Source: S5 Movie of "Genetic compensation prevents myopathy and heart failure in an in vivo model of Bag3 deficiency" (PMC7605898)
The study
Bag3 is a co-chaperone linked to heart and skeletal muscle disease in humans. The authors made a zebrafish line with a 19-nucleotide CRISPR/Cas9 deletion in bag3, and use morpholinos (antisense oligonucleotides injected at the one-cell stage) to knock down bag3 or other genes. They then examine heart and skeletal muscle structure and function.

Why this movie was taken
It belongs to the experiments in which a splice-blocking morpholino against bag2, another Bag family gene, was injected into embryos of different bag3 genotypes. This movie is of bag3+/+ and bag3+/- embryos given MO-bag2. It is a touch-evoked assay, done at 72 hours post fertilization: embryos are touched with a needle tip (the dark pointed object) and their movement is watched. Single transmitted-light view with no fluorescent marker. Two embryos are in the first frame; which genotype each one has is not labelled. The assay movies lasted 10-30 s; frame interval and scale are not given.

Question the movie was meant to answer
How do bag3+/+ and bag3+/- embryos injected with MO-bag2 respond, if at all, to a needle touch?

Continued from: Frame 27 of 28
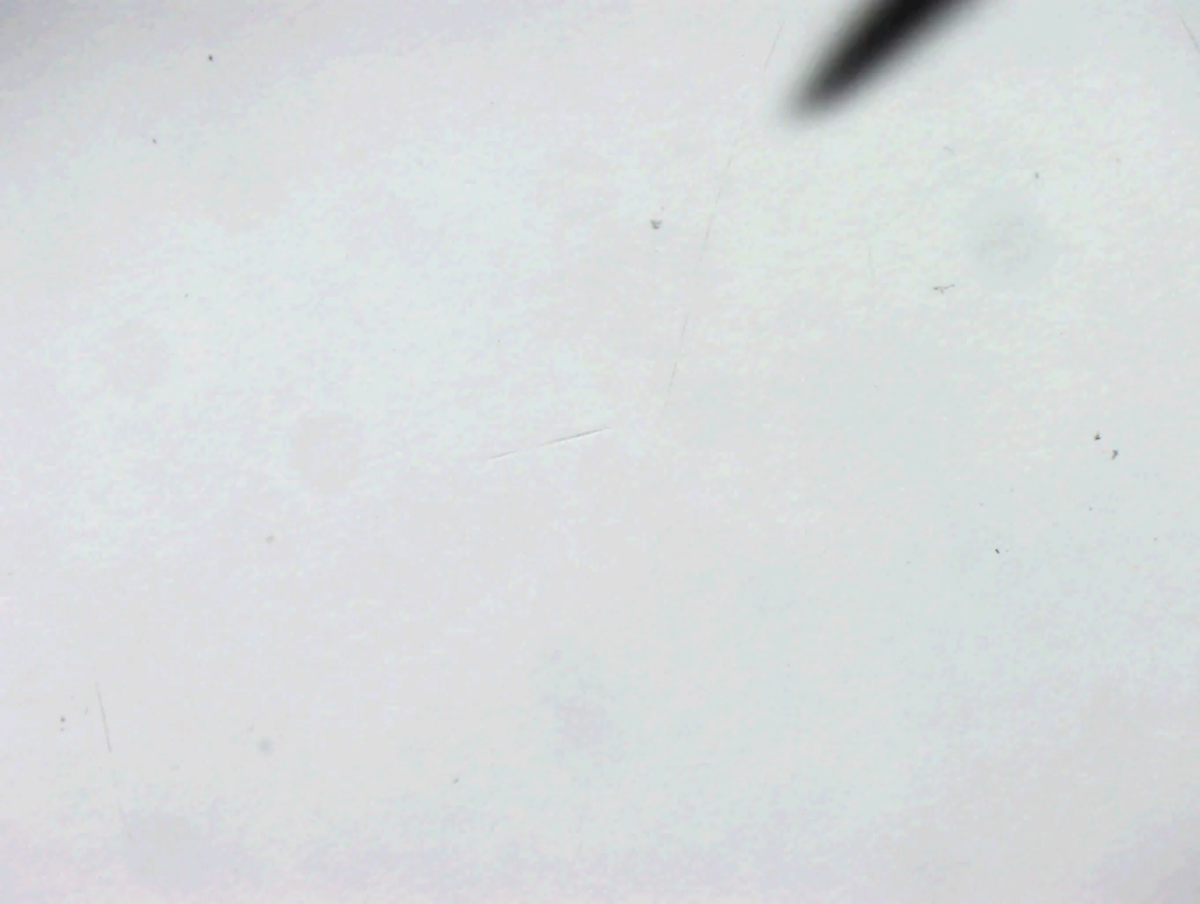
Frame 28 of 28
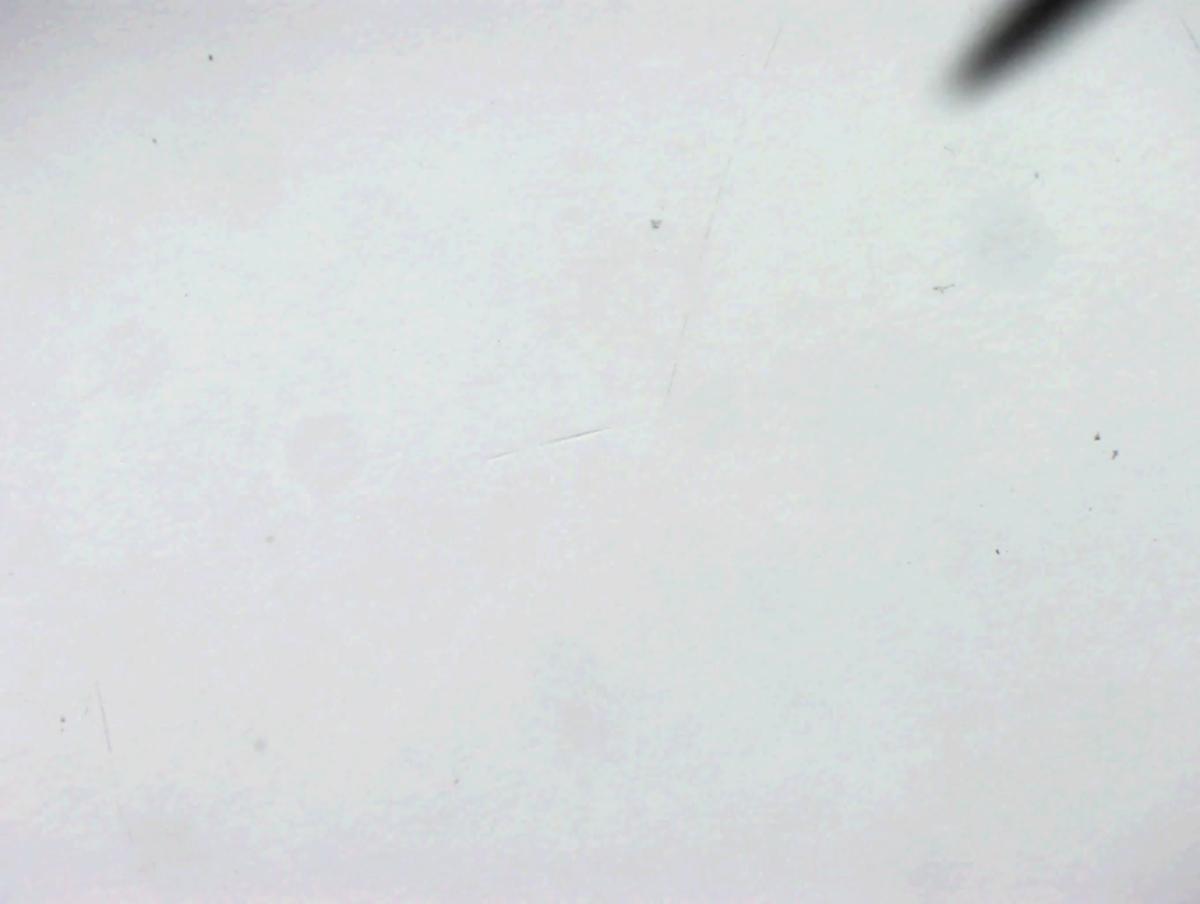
Neither embryo swims back into view, so both escapes have carried the fish away for as long as the movie can show. Only the needle moves, drawing farther off over empty dish. This adds no new behaviour: either fish could still be swimming or already resting beyond the edge.

The useful evidence is therefore the two completed responses. Each required skin sensory endings, motor circuits and axial muscle to work in sequence, so MO-bag2 injection did not abolish the reflex in embryos with at least one working bag3 copy. Bag3 may be enough to maintain the muscle when Bag2 is reduced, but weak knockdown or a small role for Bag2 at this stage would give the same result. Telling these apart needs a check of bag2 splicing and a comparison with injected bag3-/- siblings, where loss of swimming would suggest that Bag2 normally compensates for missing Bag3.

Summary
Touch excites sensory endings in the embryo's skin, hindbrain and spinal circuits fire motor neurons, and axial muscle first bends the body, then drives it forward with alternating beats. This is known from wild-type fish; the movie shows only the resulting movement. Times are frame numbers, as the interval is unknown.

The first embryo's trunk looked bent at frame 1 and was straight by frame 5, perhaps by recoil from the needle or because light was bent around its shaft. The tip lay just behind its yolk extension at frame 6; by frame 9 it had turned almost around and travelled about 1.6 body lengths. Its circuit and muscle sustained the bout after the needle left (frames 11-14), and it was gone by frame 16.

The second embryo rested straight through frame 20 while the needle approached and passed close by. At frame 21 the tip met its tail, which had already begun to bow. Its trunk curved strongly at frame 22 and reversed at frame 23, then it swam headfirst during frames 24-26, about 55 degrees off its resting heading, and was gone by frame 27. Neither had returned by frame 28.

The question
Both embryos responded to apparent touch with strong bending and sustained swimming out of view, so MO-bag2 injection did not abolish their touch-evoked escape. Frames 6-14 show this for the first embryo and frames 21-26 for the second. Their earlier stillness probably preceded effective contact and is not evidence of failure: in the companion movie of uninjected bag3+/+ and bag3+/- embryos, a fish also rests beside the needle for about ten frames before swimming off.

The movie answers the question clearly for these two fish as a mixed group, but only partly by genotype: neither embryo is labelled, and both could share one genotype. It cannot show that Bag2 is dispensable, because knockdown is not shown and no uninjected or bag3-/- siblings appear in it. Speed, endurance and sarcomere structure are also unmeasured. Yolk width is about 0.16-0.18 of body length, like the uninjected companions, so yolk size gives no sign of delay or toxicity.

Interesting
1. The first embryo turned almost around, the second by only about 55 degrees. The apparent touch was near mid-body in the first and about four fifths of the way back in the second. In younger larvae, stimulating more anterior Rohon-Beard neurons gives a larger turn (PMC4904276), which fits, but with one trial each the cause is uncertain. Touches at set body levels filmed at high speed would test this.

2. The second embryo ignored the needle moving through nearby water and swam only after apparent contact. Its threshold may favour skin touch over weak flow, or the flow may have been too weak. I am moderately confident in the pattern, as contact is inferred. Calibrated water jets and force-controlled probes in injected and uninjected siblings would test this.

3. In the companion movie of bag3-/- embryos given the same morpholino, a touched embryo shifts only about half a body length at a time and stays in view; the authors report no flight response. If doses matched, the morpholino is active, and one bag3 copy may spare the reflex when Bag2 is reduced. Confidence is moderate, since toxicity could differ between batches. Genotyping each filmed fish, checking bag2 splicing and restoring bag2 in bag3-/- embryos would test this.

